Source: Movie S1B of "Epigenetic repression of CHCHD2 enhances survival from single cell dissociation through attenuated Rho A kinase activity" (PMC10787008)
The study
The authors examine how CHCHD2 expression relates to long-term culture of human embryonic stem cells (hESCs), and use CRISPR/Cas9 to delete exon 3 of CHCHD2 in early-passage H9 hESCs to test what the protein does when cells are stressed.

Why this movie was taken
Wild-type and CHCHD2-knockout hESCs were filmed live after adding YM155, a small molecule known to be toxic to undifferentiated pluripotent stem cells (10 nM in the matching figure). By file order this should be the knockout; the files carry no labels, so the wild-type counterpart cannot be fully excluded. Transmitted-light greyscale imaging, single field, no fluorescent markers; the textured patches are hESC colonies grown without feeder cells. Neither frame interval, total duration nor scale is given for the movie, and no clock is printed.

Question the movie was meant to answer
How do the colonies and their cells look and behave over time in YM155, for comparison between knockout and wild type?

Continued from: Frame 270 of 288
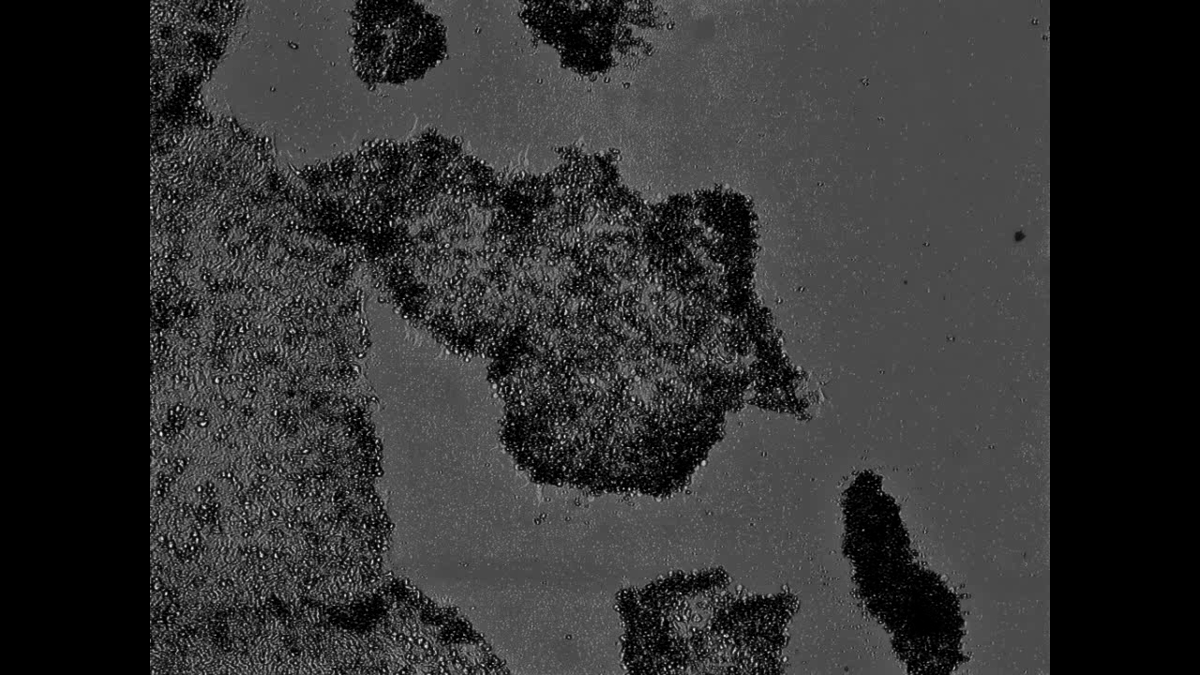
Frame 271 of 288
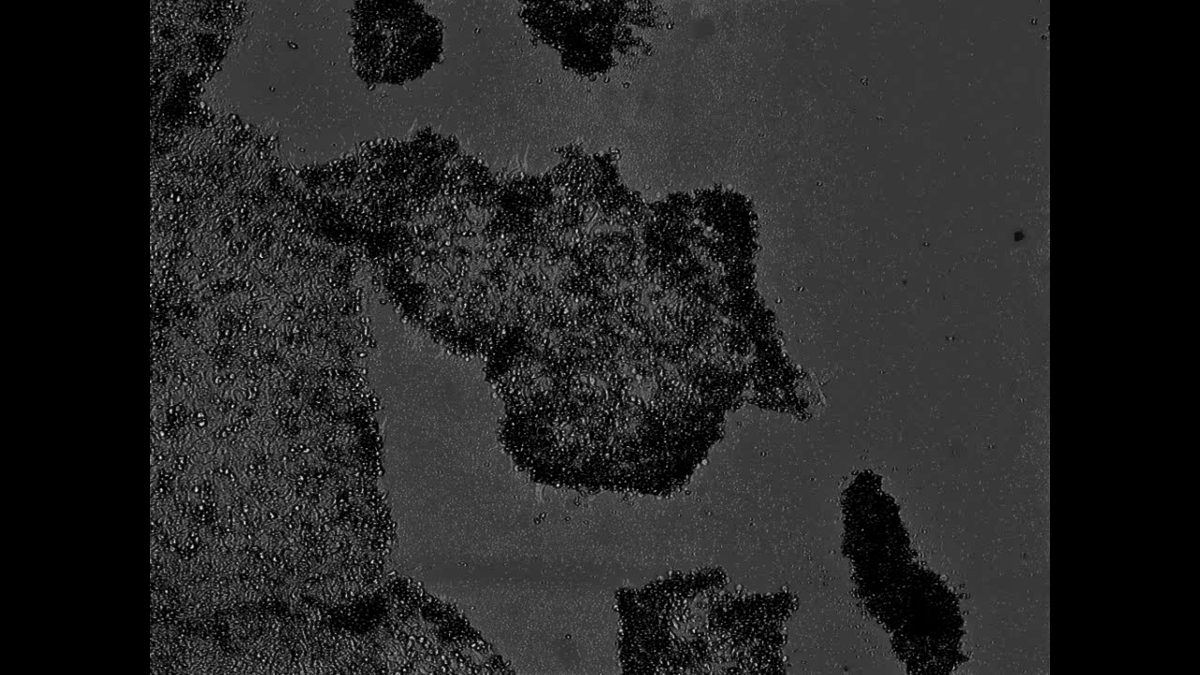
The cells have resumed small edge movements in a single step, as expected if one exposure was being held before and a new one has now been taken. At the large colony's anchored corner, the fan's fine streaks have partly rejoined into a curved, pale front with about the same reach, while the dense cells behind have hardly moved. This supports cyclic ruffling, with actin-driven lamellae repeatedly extending and folding back between adhesions, and argues that the earlier break-up was not progressive retraction, though the darker exposure also alters such thin structures.

The side colony and the colony fused below it have edged out slightly along their free margins, so adhesion still supports spreading in YM155. The left upper colony's side margin has drawn in slightly again, continuing its slow compaction. The tall lower colony is unchanged, and no sheet opens or sheds cells in a way that would suggest faster killing.

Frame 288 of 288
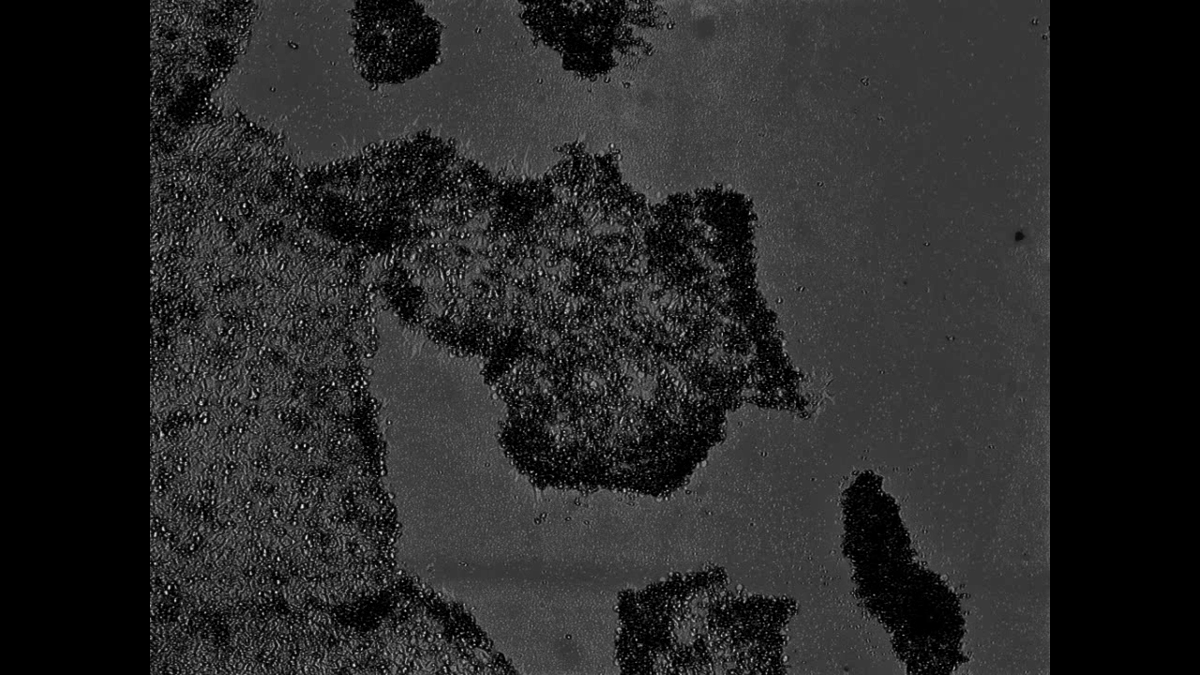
The side colony and the bridged colony are still merging in YM155, and their former edges are flattening as they join. The gap's apex below the neck has filled further, and a lane of flatter cells now cuts through what was a continuous dense rim on the bridged colony. Cells there have probably spread because an edge that becomes interior loses its contractile rim. This suggests that the dense rims partly reflect reversible crowding under tension, not only dying cells.

The edge colony has also advanced and filled more of its notch. The large colony's corner fan is streaked again with little net movement, consistent with ruffling, while the left upper colony looks denser and the tall lower colony is unchanged.

The movie therefore ends with attached, largely continuous sheets and no wave of killing, although slow loss remains possible. In the companion YM155 film, with the same number of exposures, the colonies had already broken into clumps of rounded cells by the halfway point, so survival here is a real difference. File order makes these the knockout cells, but without elapsed time, an apoptosis marker or replicate fields it cannot be pinned on losing CHCHD2.

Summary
Human embryonic stem cells live as adherent sheets. Integrins grip the dish, cadherin junctions join neighbours, and contractile actomyosin at free edges opposes spreading. No clock is printed, so times are frame numbers; the film holds 48 exposures, each shown for about six frames.

At frame 1 the colonies were flat, spiky-edged and separate or narrowly bridged. By frame 9 some cells had rounded and some edges pulled in; by frame 25 several points had re-formed. The large colony fused with its bridged neighbour by frame 67, the side colony joined the colony below it around frame 97, and it joined the bridged colony by frame 139. It then kept spreading to frame 288, closing much of the gap between them.

Other colonies compacted. The tall lower colony became narrow and dense by about frame 103 and then stayed so. The upper colonies also became denser, with partial, temporary reversal in one. The edge colony shrank out of view by about frame 116, and a spreading margin entered there afterwards. The large colony kept most of its area but gained dense clusters, especially between frames 181 and 217, and dense rims. Probably adhesion and proliferation favoured spreading in some places, while contraction, crowding or slow death dominated elsewhere.

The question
In YM155, these colonies remain attached, fuse and locally expand, while rounded cells accumulate and several smaller colonies compact (compare frames 1, 31, 175 and 288). No wave of detachment or sheet collapse occurs.

The companion YM155 film, also 48 exposures, ends very differently. Its sheets gather dark rounded cells at their edges by about frames 62–92, the edges become dense rings, and the interiors break into clumps between frames 104 and 140, with no recovery. Over that same stretch the colonies here were joining. By file order the dying film is wild type and this one the knockout, so the films suggest that cells lacking CHCHD2 survive YM155 better.

They are not untouched. In the two untreated growth films the sheets stay flat and pale with sparse round bodies, and most colonies spread, without the dense rims and compacted colonies seen here, although optics and exposure differ. The files carry no labels, frame interval, drug onset or death marker, and each condition is one field. Darkening exposure also inflates apparent density.

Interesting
1. If file order is right, losing CHCHD2 protects. That is the opposite of what its role with Bcl-xL in restraining Bax predicts (PMC7849849). CHCHD2 may favour death under this stress, or the clone may take up less drug: hESCs lacking the transporter SLC35F2 lose sensitivity to YM155 (PMC6532689). The difference between films is clear, its cause unknown. Re-express CHCHD2, compare several clones, and measure SLC35F2, DNA damage and cleaved caspase-3 over time.

2. Fate differs between colonies in one field: the side colony spreads while the tall lower colony compacts (frames 31–288). Size, edge fraction or local state may set drug sensitivity. The divergence is clear, its cause a guess, and the side colony extends out of view. Plate colonies on micropatterns of set sizes and image caspase-3/7 activity in YM155.

3. Dense cells concentrate at free rims, while a lane of flatter cells replaces the rim near the new junction (frames 253–288). Rim crowding may depend on edge tension and be reversible: edge cells of hESC colonies are known to have more myosin activity and traction (PMC4585749). However, the dying companion colonies also darken at the rim first, so these could be stressed or dying cells. Image nuclei, phospho-myosin and cleaved caspase-3, with and without ROCK inhibitor.

